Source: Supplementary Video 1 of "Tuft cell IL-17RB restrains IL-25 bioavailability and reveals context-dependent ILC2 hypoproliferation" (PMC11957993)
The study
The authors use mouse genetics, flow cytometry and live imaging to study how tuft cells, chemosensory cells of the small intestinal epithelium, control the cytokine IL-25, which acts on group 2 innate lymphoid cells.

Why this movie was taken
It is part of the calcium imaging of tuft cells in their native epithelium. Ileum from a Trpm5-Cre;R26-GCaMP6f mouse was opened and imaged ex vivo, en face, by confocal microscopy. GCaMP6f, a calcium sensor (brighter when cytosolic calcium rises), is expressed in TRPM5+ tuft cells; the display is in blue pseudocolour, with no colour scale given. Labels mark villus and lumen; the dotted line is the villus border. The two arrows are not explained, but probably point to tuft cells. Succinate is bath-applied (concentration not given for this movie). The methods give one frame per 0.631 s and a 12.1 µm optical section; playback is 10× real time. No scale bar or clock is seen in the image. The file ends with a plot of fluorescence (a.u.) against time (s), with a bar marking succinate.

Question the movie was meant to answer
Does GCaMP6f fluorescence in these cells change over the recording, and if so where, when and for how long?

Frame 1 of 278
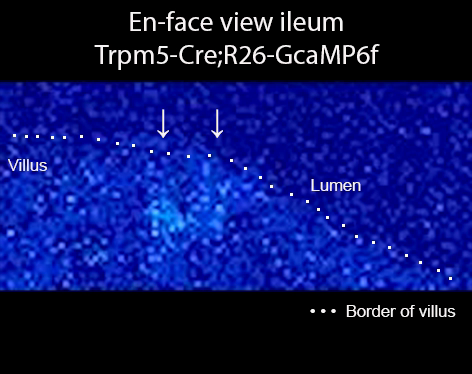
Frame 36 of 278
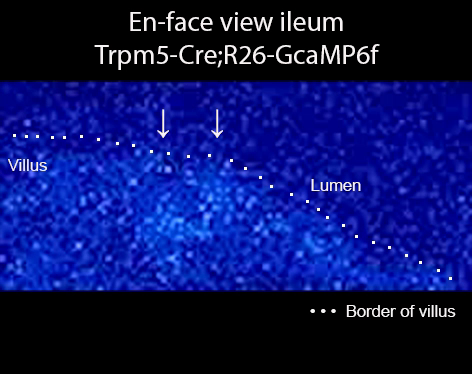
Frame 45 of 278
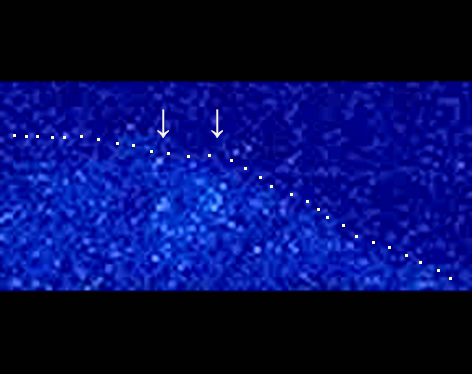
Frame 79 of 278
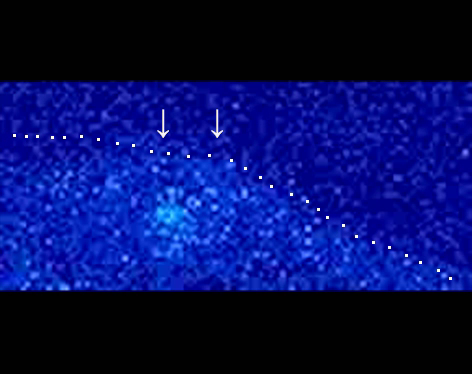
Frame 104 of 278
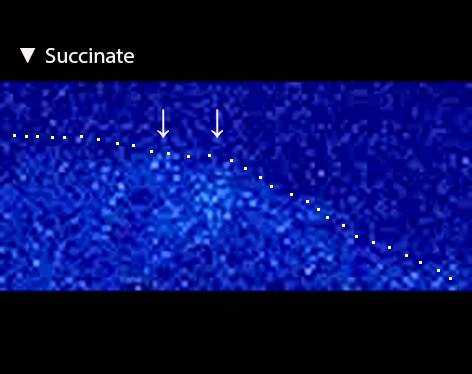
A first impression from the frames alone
The two tuft cells appear to take turns: each fires about every 33 s, roughly half a cycle out of phase with the other. On the plot, left-cell peaks lie near 5, 18, 51 and 83 s and right-cell peaks near 35 and 68 s, with the right rising again near 100 s. From 18 s on, each cell repeats about every 32-33 s. The pooled events (18 L, 35 R, 51 L, 68 R, 83 L, about 100 both) are about 15-17 s apart and alternate strictly until the shared rise. The frames agree: near frames 8, 69-84 and 122 only the left is bright, and at 54 and 99 only the right. The notes call the cells independent, but regular alternation suggests coupled oscillators, reciprocal paracrine inhibition, or a common slow driver. The strongest mundane alternative is the villus rocking so that each cell in turn enters the 12 µm section. With only two cycles, chance is also possible.

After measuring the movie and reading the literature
Two gut tuft cells flash alternately before stimulation
Before any response to succinate, one pair of neighbouring sensory cells in a mouse gut villus gave six brief calcium flashes, the last five of them taking turns about 16 s apart, which may be chance rather than communication between the cells.

The test that matters, many pairs recorded for many minutes with a calcium-insensitive reference, cannot be run here: there is one pair, one movie and six flashes. So the pattern can be described but not explained.

Tuft cells are usually studied for their answer to a luminal cue such as succinate. In this recording two neighbouring TRPM5+ cells are active before that answer. The left cell flashes at 6, 18, 51 and 83 s and the right at 35 and 69 s; both then rise together near 101 s. Each flash is centred on its own cell, and the largest are four to six times anything in 41 control regions of the villus. My traces match the authors' plot once file frames are set to 0.69 s; about one in four is a duplicate.

Five of the six flashes alternate, about 16 s apart. The first does not: the record opens with two left flashes 12 s apart, and the '33 s period' rests on three intervals. The order alone would arise in 20-35% of shuffles. The evenness is rarer, p between 0.00005 and 0.004 depending on event timing and refractory period, but the test was chosen after seeing the pattern. If each cell is granted its own 33 s rhythm, evenness has p 0.03 and non-overlap 0.45.

Rocking of the villus finds little support. Edge movement does not follow either cell, left flashes occur at opposite displacements, and an injected 2-pixel movement was detected. Against this, the tissue drifts slowly, and villus contrast correlates weakly with the right cell (2 of 16 tests), so a focus change remains possible. Mutual inhibition is not shown: the right cell is slightly dimmer during left flashes (p 0.03), but the reverse is not significant (p 0.24). No rhythm is seen after succinate acts.

The paper plots these flashes, and Fig. 2f shows small prestimulus transients in another cell at intervals I read as 33-80 s. The passages I read mention neither spontaneous activity nor timing between cells; Fig. 3 and Extended Data Fig. 3 hold no calcium traces. The nearest other paper I opened, on tracheal brush cells, shows evoked spread of excitation, a different behaviour. Ten searches of open titles and abstracts found no alternating tuft cells.

My judgement (inference): the flashes are secure and already plotted. Alternation is a suggestive pattern in one pair, most likely two independent cells out of phase; coordination has about a 13% chance.

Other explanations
The deciding tests (many pairs, long unstimulated recordings, reference colour, blockers) cannot be run on this file.

1. Coupling between the cells, about 15%. For: even spacing, 0 of 4 left flashes within 10 s of a right one, and the right cell slightly dimmer during left flashes (p 0.03). Against: the reverse effect is not found (left during right flashes, difference -3.4, p 0.24): the left is low in right flash 1 (36.5 vs 46.6) but not in flash 2 (49.1), and stays low just after flash 1 (38.4). Cause untested.

2. A common slow driver near 16 s, about 10%. For: the pooled clock is tidier than the left cell's own intervals. Against: tissue brightness and edge position show no significant relation to events.

3. Villus rocking, about 10%. For: slow drift exists (fitted vertical shift about +5 px near 40 s to -6 px near 105 s); the right-flank edge has a weak 33 s component of 1.4 px, but similar amplitudes at 28 and 40 s, and the left flank 1.0 px at 16.5 s; villus contrast correlates with right flashes (-0.23, p 0.01) and with the sum (-0.22, p 0.02), 2 of 16 tests; left annulus vs right flashes -0.24, p 0.06. Against: edge motion vs L, R or L-R gives p 0.16-0.93; left flashes occur at opposite displacements (+3 px at 18 s, -2 px at 83 s); both cells are dim between flashes. The estimator detects an injected 2 px, 33 s shift, but with frame noise of about 2.5 px. Axial motion is untested.

4. Duplicate frames, display or overlay artefact, 5% or less: duplicates are regular and flashes are confined to one cell.

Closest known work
Nearest is the source, PMC11957993 (opened): same cells and sensor, prestimulus transients plotted without comment. What is left as new is only their relative timing in one pair.

PMC10396310 (opened, keyword passages): succinate on mouse tracheal TRPM5+ brush cells; excitation spreads outward by acetylcholine and then gap junctions. Same cell family; differs in being evoked, positive spread to other cells. 'Oscillat' and 'spontaneous' matched nothing about resting cell calcium.

PMC11724094 (opened; no match for spontaneous/oscillat/basal): tracheal tuft cells release ATP, a possible paracrine route.

PMC12105425 (opened, keyword passages): single tracheal tuft cell calcium; 'spontaneous' appears only for cultured neurons.

PMC7619444 (opened, keyword passages): intestinal tuft cells release acetylcholine into the lumen; no pair timing in the passages returned.

PMC12901585 (opened, conference abstract): organoid tuft cell calcium planned; no timing.

Not opened, search openings only: PMC5317010 (oscillating calcium in Drosophila discs), PMC3266908 and PMC4227708 (cell-to-cell signalling in taste buds).

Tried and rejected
Lateral rocking: displacement fit with an injected positive control and edge position on two flanks; no significant link to events. Focus proxies: villus contrast gave 2 of 16 tests at p 0.01-0.02, annuli none below 0.06; axial motion not excluded. Noise: control ROIs reach 16 units against 60-103. Duplicate frames: regular, harmless. Inhibition: left by right not supported (p 0.24); right by left weak (p 0.03, uncorrected). Rhythm after succinate: none seen. The 33 s period per cell: not established, three intervals with the first 12 s one omitted. Replication: no other movie.

